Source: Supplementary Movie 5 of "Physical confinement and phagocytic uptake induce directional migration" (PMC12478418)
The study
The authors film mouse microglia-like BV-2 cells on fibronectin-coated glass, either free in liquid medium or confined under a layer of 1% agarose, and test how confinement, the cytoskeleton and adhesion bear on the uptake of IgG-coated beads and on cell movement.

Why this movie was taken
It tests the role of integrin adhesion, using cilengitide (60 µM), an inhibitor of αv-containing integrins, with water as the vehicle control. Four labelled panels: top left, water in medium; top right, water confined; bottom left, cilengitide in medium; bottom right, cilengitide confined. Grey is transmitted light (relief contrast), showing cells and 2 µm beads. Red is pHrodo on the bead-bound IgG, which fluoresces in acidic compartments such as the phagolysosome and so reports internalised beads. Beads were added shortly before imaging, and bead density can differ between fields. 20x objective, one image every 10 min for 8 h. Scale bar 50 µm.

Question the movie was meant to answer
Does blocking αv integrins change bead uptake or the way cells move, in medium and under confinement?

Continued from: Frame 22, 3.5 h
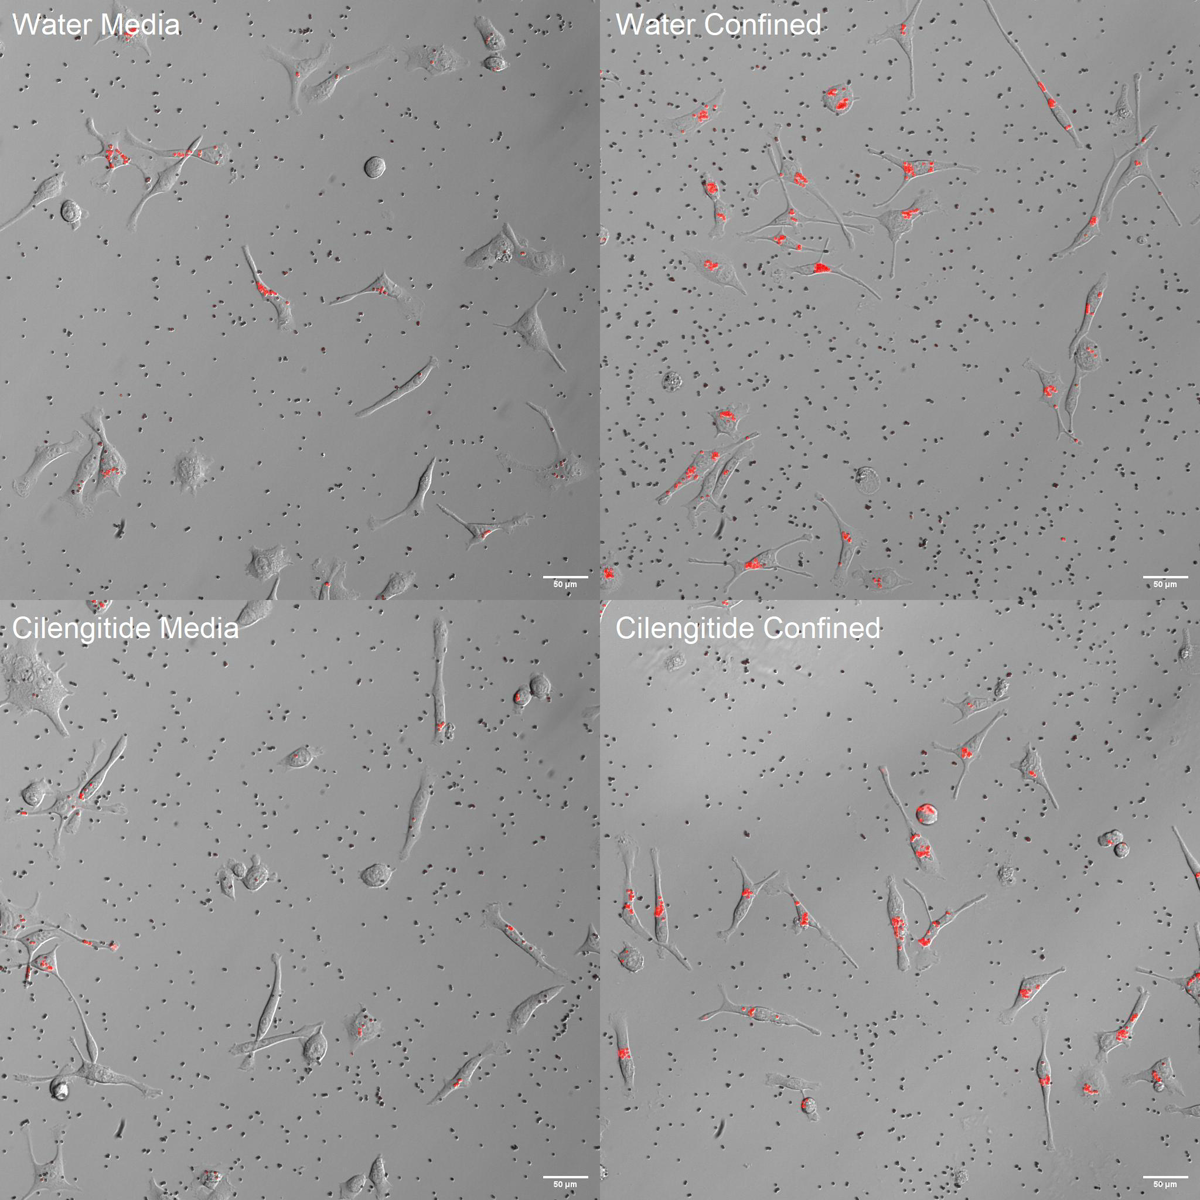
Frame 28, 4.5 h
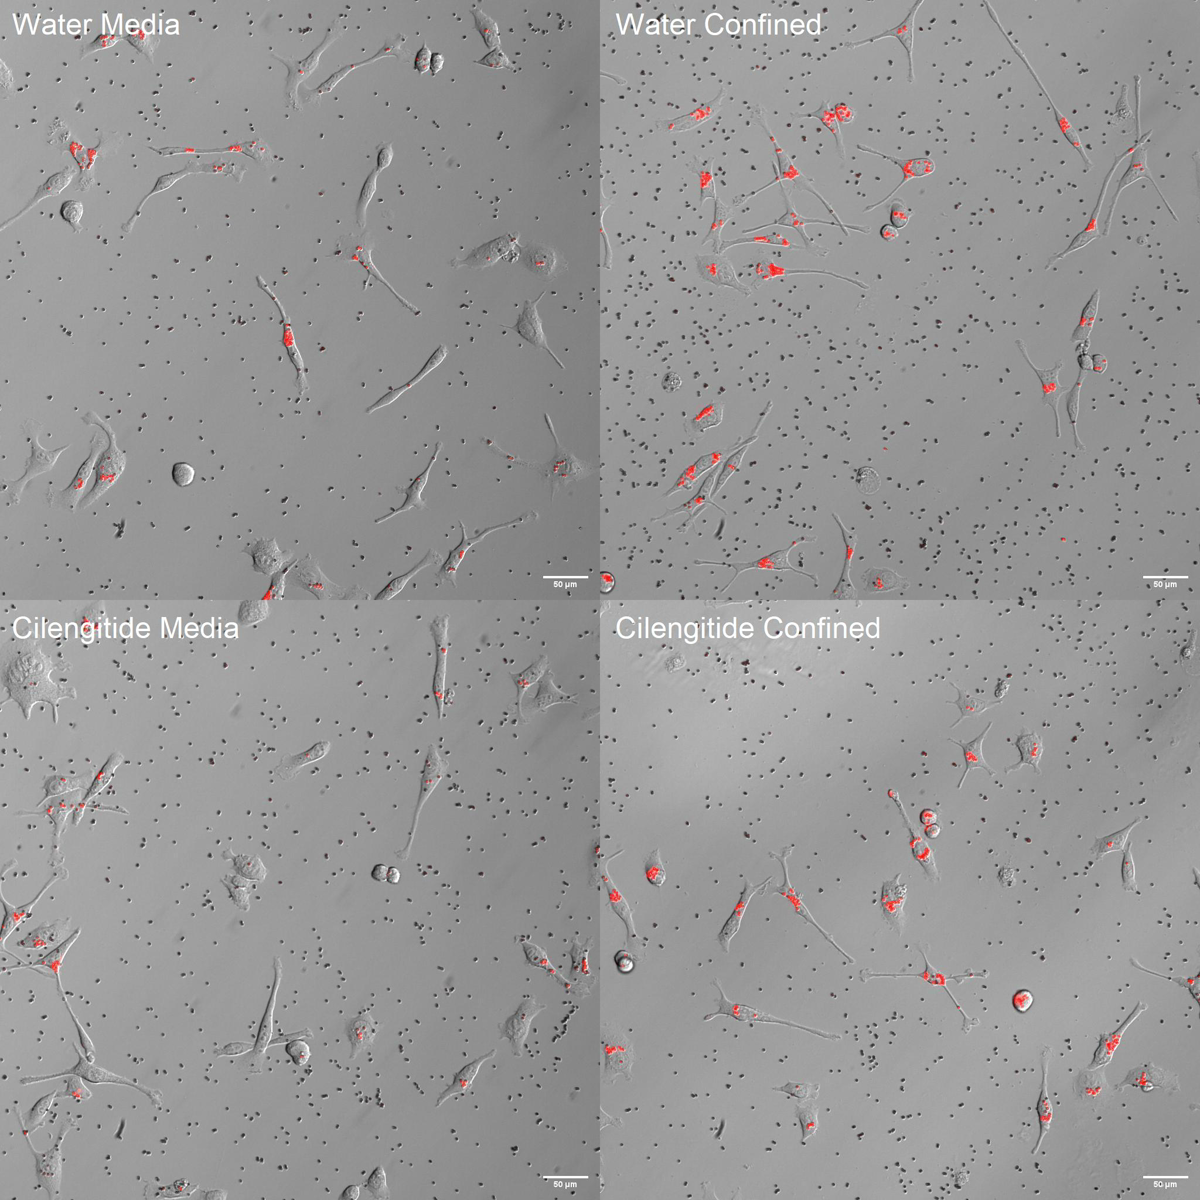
BV-2 cells complete division and regain adhesion with αv integrins blocked, in medium and under agarose. In drug without a roof, a cell that was still partly flattened becomes a smooth sphere, then a doublet by about 4.3 h, as expected for mitotic de-adhesion and cytokinesis. The earlier pHrodo-bearing doublet there has spread again, its signal still mostly in one member. The confined treated doublet likewise opens into two elongated cells. Water daughters in medium also re-spread, one pair within half an hour of appearing, so in drug grip on the glass probably returns through receptors the drug spares or blocks incompletely; these few pairs cannot exclude a slower return.

Cargo does not block this cycle: a confined water cell rounds by 3.8 h and is two by 4.3 h, and a treated confined sphere also divides, pHrodo entering both products each time.

Uptake does not slow in medium, where the pHrodo-positive area nearly doubles again with or without drug; in the treated branched cluster the gain lies near the cell bodies. Confined water cells add a little, while confined treated cells hold steady and mainly redistribute cargo. Both drug fields still contain moving cells.

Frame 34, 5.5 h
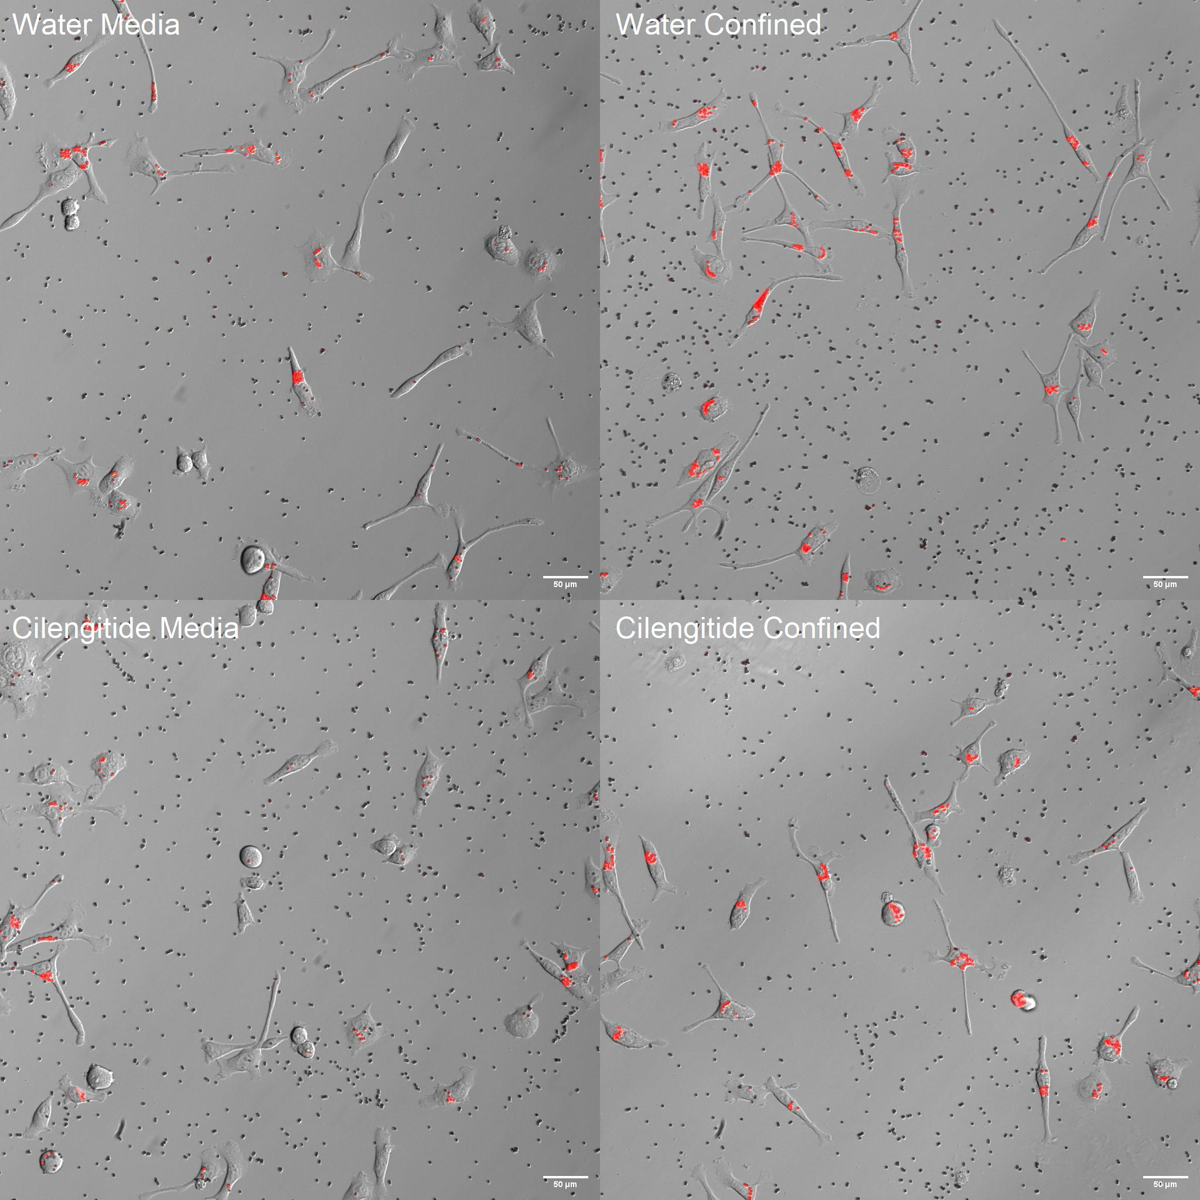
Adhesion is being switched off for division and back on afterwards in all four conditions, and αv block stops neither step. In drug without a roof, a branched cell apparently withdraws its long processes and is a smooth sphere by about 4.8 h, probably entering mitosis, but it is still an undivided sphere at 5.5 h; the doublet seen at 4.5 h begins to flatten. Under agarose, one member of the treated doublet elongates by 5.0 h while its sister is still round, so re-spreading varies even within a pair. Water daughters re-spread too; one bead-laden control in medium is a doublet by 5.0 h and two flattening cells half an hour later.

One pHrodo-bearing treated sphere under agarose, round since about 4.0 h, also stays rounded all hour. It looks two-lobed at 5.3 h but less clearly so at 5.5 h, suggesting blebbing or delayed or failed cytokinesis.

Treated confined cells also repolarise: a branched one replaces sideways arms with opposed ones while its phagosomes stay at the hub, probably held around the microtubule-organising centre. In medium the pHrodo-positive area keeps growing, by about half in drug and a fifth in water, so αv block has not ended filling there.

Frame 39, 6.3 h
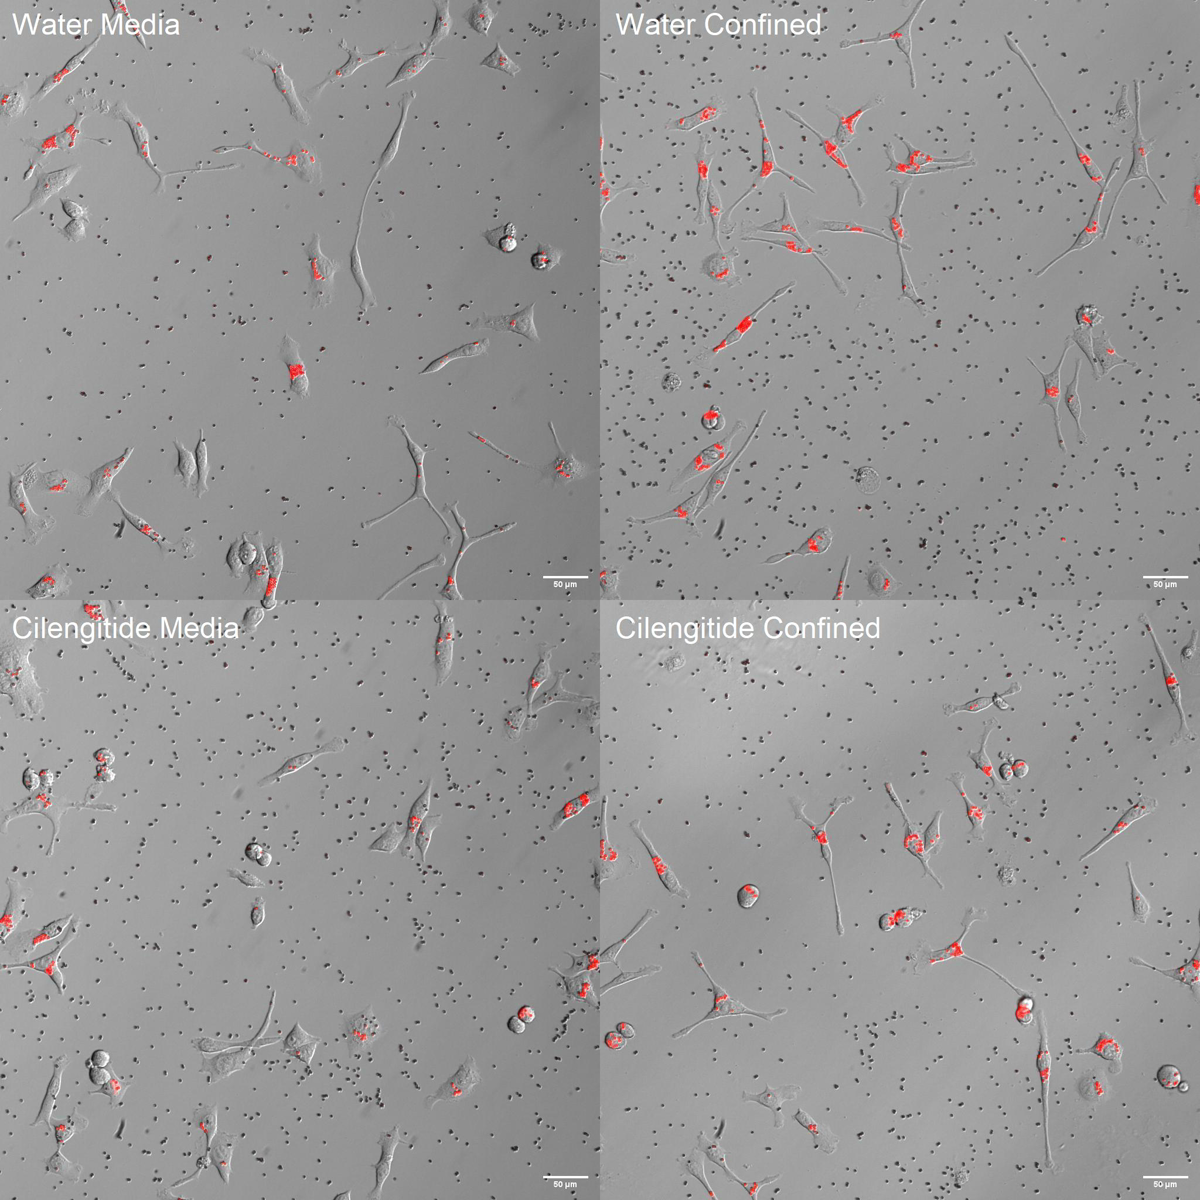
Mitosis now dominates. αv block does not stop cleavage, though some treated cells take longer over it. Under agarose with cilengitide, a spread pHrodo-bearing cell is a sphere by 5.7 h and a doublet by 6.2 h; another goes from sphere to doublet in about 20 minutes. Water controls in medium also take about 20 minutes, consistent with cortical actomyosin rounding the cell as it releases its adhesions, then a contractile ring dividing it. In contrast, the treated sphere in medium that rounded by 4.8 h cleaves only by 6.0 h. Integrin adhesion can support cytokinesis in other cells [PMC9791049], so a drug effect is possible, but too few cells divide here to show one. The agarose roof evidently yields enough for division.

Two treated spheres lingering under agarose also become two-lobed, so the failed cytokinesis I raised at 5.5 h is now less likely. A treated pair in medium has begun to re-spread by 6.3 h. Phagosomes often enter both daughters, though one treated doublet in medium keeps most in one half.

A treated, confined branched cell meanwhile swings a process onto one of these rounded cells and keeps contact for half an hour without visible engulfment, so protrusion steering persists. Treated cells in medium continue to fill, partly as laden cells enter the field but also in cells already present.

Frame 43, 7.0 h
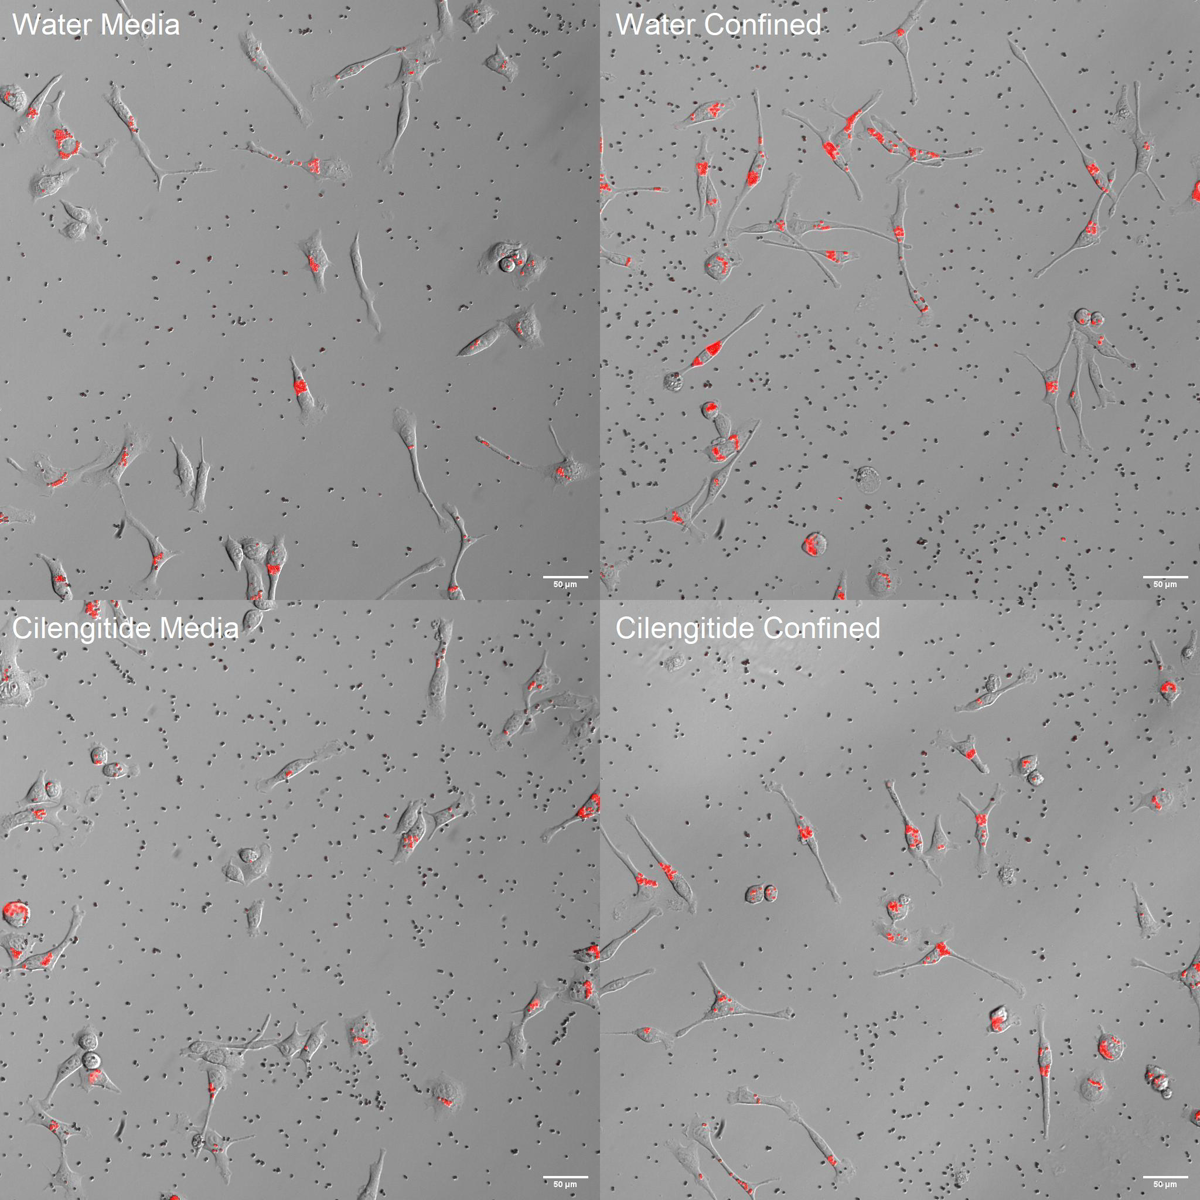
After a burst of division, re-adhesion is the main activity, and αv block delays it only in some cells, if at all. In drug without a roof, the doublet whose phagosomes lay mostly in one half begins flattening by 6.5 h; by 7.0 h both daughters are elongated, the cargo still uneven. Another pair stays mostly round for the whole 40 minutes, and in two others one member flattens before its sister. Receptors the drug spares, such as α4β1 or β2 integrins, or incomplete block could supply the grip, while cell-cycle timing may set the spread; water daughters in medium also flatten unevenly.

Mitotic entry continues: pHrodo-laden spread cells become spheres in treated medium and in confined water. Under agarose with cilengitide, a sphere resolves into a doublet by about 6.8 h, signal in both halves. The treated branched cell's process loses contact with the rounded neighbour, which survives intact, so that contact was probably exploratory rather than phagocytic. Treated cells in medium gain a little more pHrodo signal; the other three fields change little.

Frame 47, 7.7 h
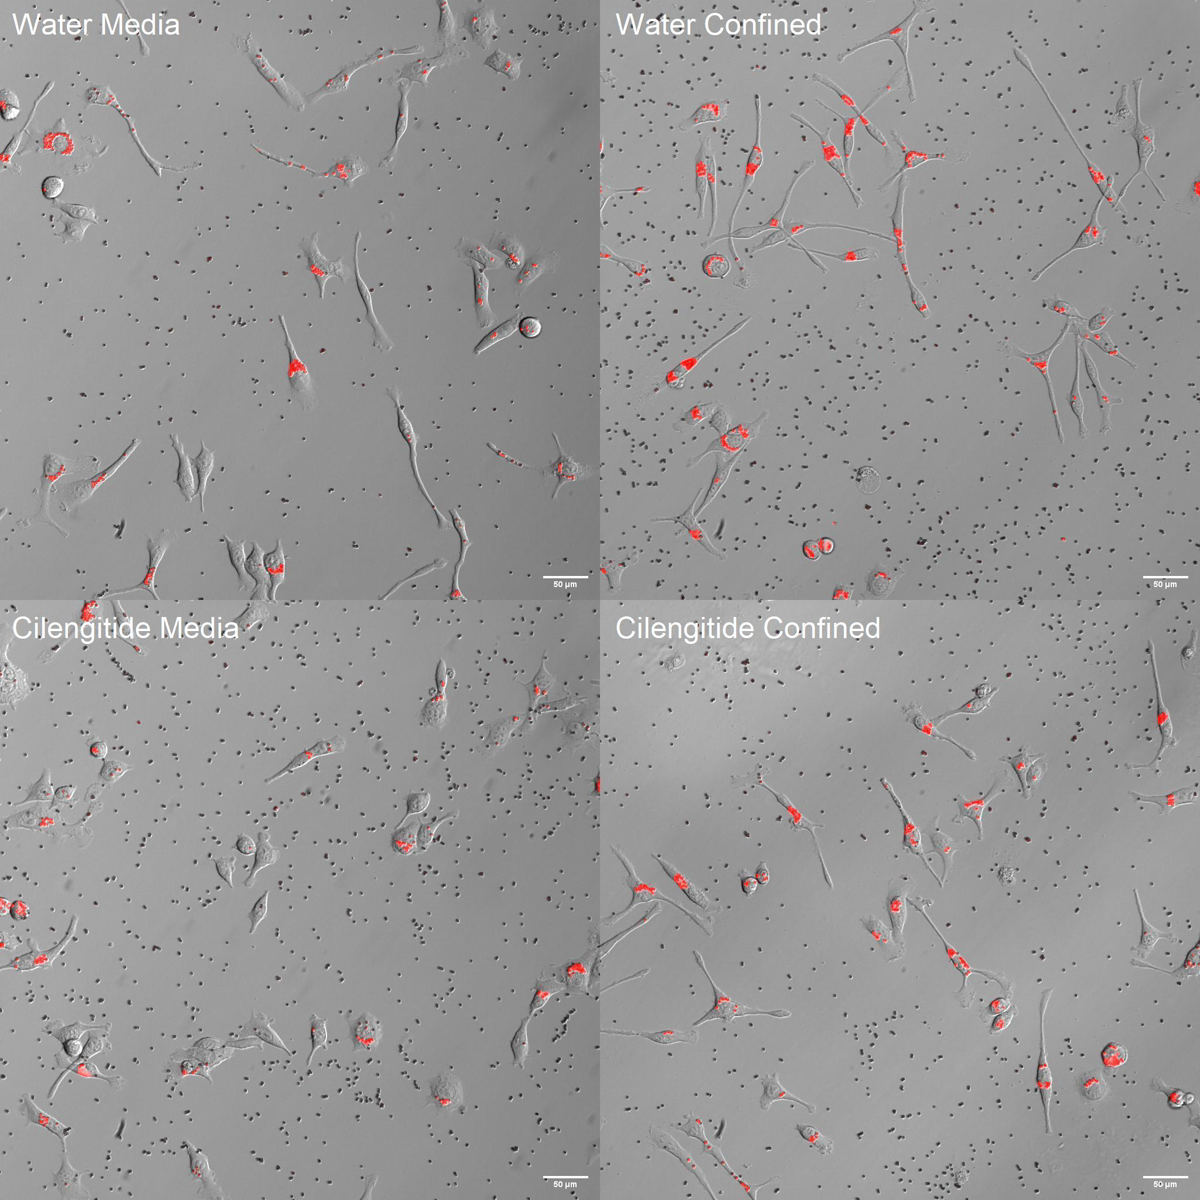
A treated confined cell now shows that αv block leaves polarised migration working. The branched cell that had reached toward its rounded neighbour slims into a spindle and shifts its body along that process, mainly after 7.3 h, with its phagosomes travelling along. Actin protrusion and rear contraction probably drive this, gripping through non-αv receptors or the agarose. That neighbour divides by 7.2 h; the process then regains contact with a daughter without engulfing it, so the separation at 7.0 h was temporary.

Division continues elsewhere. A bead-laden confined water sphere elongates and cleaves by 7.5 h, and a pHrodo-rich treated sphere in medium becomes two by 7.3 h, cargo entering both products. Two water cells in medium round up, probably for mitosis.

Two treated confined pairs spread, yet the pair formed by 6.8 h stays mostly rounded. Water daughters flatten too, so any αv effect on re-adhesion looks partial or variable. New uptake remains slight despite many free beads.

